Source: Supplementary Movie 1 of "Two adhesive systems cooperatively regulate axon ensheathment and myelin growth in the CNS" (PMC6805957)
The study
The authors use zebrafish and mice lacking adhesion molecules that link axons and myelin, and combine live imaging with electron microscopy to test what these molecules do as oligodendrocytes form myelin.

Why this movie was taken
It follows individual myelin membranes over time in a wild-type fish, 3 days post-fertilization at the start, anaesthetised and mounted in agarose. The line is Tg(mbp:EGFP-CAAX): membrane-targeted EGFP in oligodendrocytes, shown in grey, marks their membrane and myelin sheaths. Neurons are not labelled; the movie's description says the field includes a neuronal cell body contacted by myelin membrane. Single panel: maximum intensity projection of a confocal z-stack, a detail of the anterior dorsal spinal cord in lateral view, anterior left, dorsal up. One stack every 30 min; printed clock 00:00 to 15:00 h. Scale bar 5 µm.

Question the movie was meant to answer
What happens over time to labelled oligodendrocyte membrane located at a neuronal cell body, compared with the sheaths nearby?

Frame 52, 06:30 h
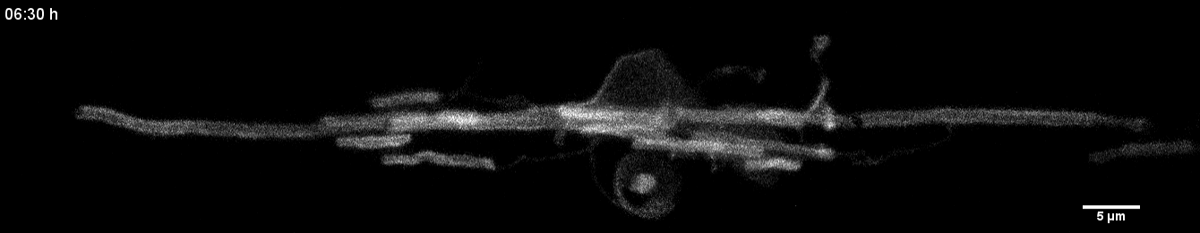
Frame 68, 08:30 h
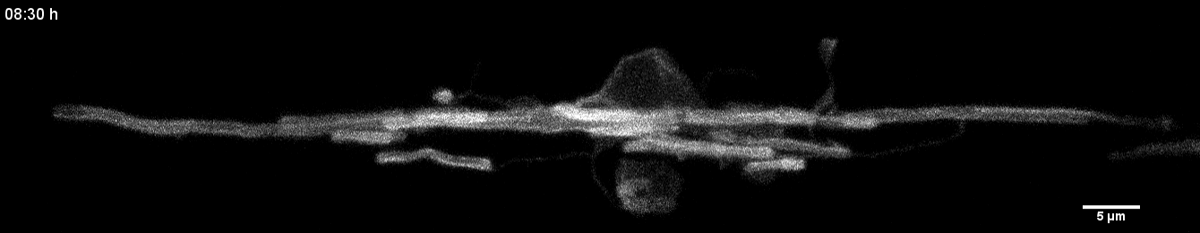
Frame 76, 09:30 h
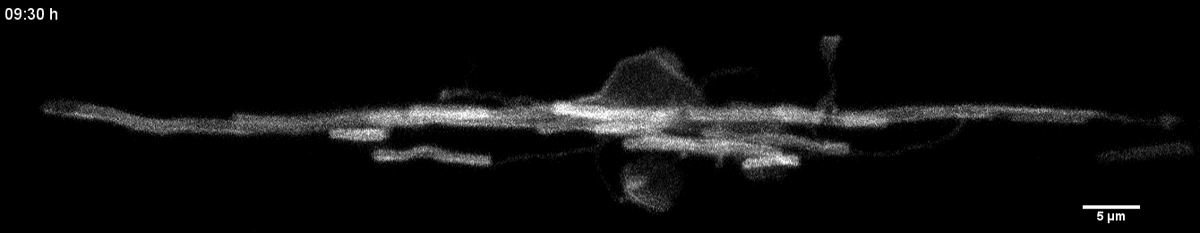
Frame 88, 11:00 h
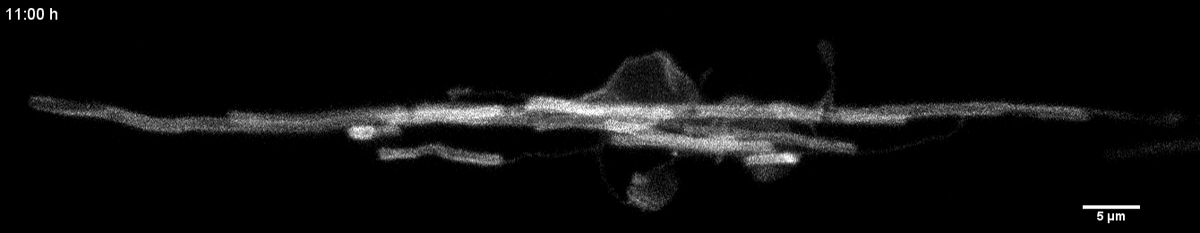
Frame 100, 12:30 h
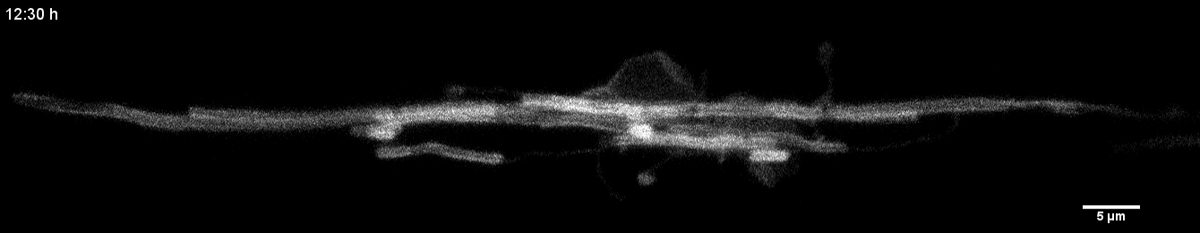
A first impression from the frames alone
Two branches that appear to share one stalk have opposite fates: one sheath grows while the soma covering is withdrawn. Seen: from about 06:30 a faint, nearly horizontal process runs posteriorly from the isolated anterior-ventral sheath and meets the curved strand to the ventral covering close to where that strand joins the ventral sheaths. The isolated sheath began short (about 5 µm) and off the main tract, but it lengthened to roughly 11-12 µm and survived. The covering on the other strand was reduced to remnants by 12:30. Inference: if both strands belong to one branch, the keep-or-withdraw decision is made at each contact, not by cell or branch. It also means short initial length and isolation from the tract do not doom a sheath. The notes describe each strand but not their apparent junction.

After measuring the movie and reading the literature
Forked process: one sheath grows, one wrap retracts
In one wild-type zebrafish movie, two thin processes that appear to meet at one point end differently: one carries a sheath that about doubles in length, while the membrane on the other, covering a presumed nerve cell body, is withdrawn; opposite fates within one myelin-making cell are already known, and a flat projection cannot prove that the stalk is shared.

An oligodendrocyte tries many targets and keeps some. Does this movie show two trials on one forked process ending in opposite ways? The deciding test, tracing both strands through the z-stack, cannot be run, so a shared stalk remains an inference from one apparent fork in one movie.

What is seen holds up, with corrections. A short sheath below the main tract grows from about 5 µm at 1 h to 11 µm by 11 h and about 12 µm at the end, lengthening at its far end. A thin process leaves its near end. It is clear by 3 h and probably present from 1.5-2.5 h, earlier than reported. From 6.5 to 12.5 h, signal runs unbroken from this process round a corner into the curved strand in 13 of 13 stacks, while a control line inside the corner is dark. Averages show both arms entering one small web. The soma covering shrinks from 23 µm² at 9 h to 2 µm² at 12.5 h while the isolated sheath changes little. The bulb left behind sits on a different process and seems to be a collapsed short sheath; the curved strand is left bare.

Some evidence speaks against a stable fork. Before 5.5 h the process met a bright flap that later withdrew. Small gaps appear at 13-13.5 h as everything dims, and the strand was not detected at 6.0 h. The image is a projection of 1 µm steps, and bright sheaths could hide one strand passing beyond the other; the test beyond the corner was uninformative. I put the shared stalk at about 70%.

The claim that each contact decides its own fate is untested. The two targets differ in kind, neither is labelled, and a decision in the distal arm fits equally. The claim that short, off-tract sheaths are not doomed rests on 1 of 7 short contacts here; the other 6 were lost. The source paper already plots short sheaths that grow and sheaths of many lengths that retract.

Fig. 1f arrows the covering's retraction and its stills include the meeting processes without comment. No opposite-fate pair on a fork was found in the two other movies opened, where it was mostly hidden. Klingseisen and colleagues already reported distinct processes of one wild-type oligodendrocyte growing sheaths and leaving cell bodies at the same time, and inferred local control. What is left is a single, finer anatomical case, with no direct report found in limited searches.

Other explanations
1. Overlap in projection at different depths (about 25-30%). For: MIP, bright neighbours, changed end point before 5.5 h, small dips at 13-13.5 h. Against: stable corner with no gap in 13 of 13 stacks. Decisive test, z-stack tracing, cannot be run.
2. Two different oligodendrocytes (about 15%, overlaps with 1). For: no single-cell label. Against: isolated patch brightening together; similar to single wild-type cells in Supplementary Fig. 2d.
3. Covering leaves focus or dims rather than retracts (about 5%). Against: 10-fold area loss while the neighbouring sheath changes little; authors score it as retraction.
4. Decision made in the distal arm rather than at the contact: not excluded; one fork cannot separate these.

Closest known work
PMC6912162 (Klingseisen 2019; opened), nearest: distinct processes of an individual wild-type oligodendrocyte form, grow, or retract from a cell body or axon at the same time; authors infer 'distinct localized interactions'. Same: opposite fates in one cell, soma retraction beside growth, same inference. Left as possibly new: two arms of one apparent stalk, n=1.
PMC5912901 (2018; opened): soma wrapping alongside normal sheaths; 11 of 13 wild-type wraps retracted between 4 and 8 dpf. No stalk comparison in passages read.
PMC10198724 (2023; opened): an example cell lost 11 of 22 immature sheaths and kept 11; no sibling-fork comparison in passages read.
PMC7523326 (2020; opened): axon subtype affects nascent sheath growth and pruning.
Searches for branch-specific fate gave no direct match; titles and abstracts only.

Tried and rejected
Ridge tracker in a check jumped to the soma covering; its coordinates, and its drift registration (near-zero shifts), were discarded. Signal beyond the junction did not discriminate. Junction fits in a check scattered by about 17 px in x; the constrained routes of a check scatter by 12 px. Box length of the isolated sheath at 13.5 h and of the dorsal-anterior sheath after about 10 h judged unreliable. Search for the 2013 single-oligodendrocyte paper did not return it.

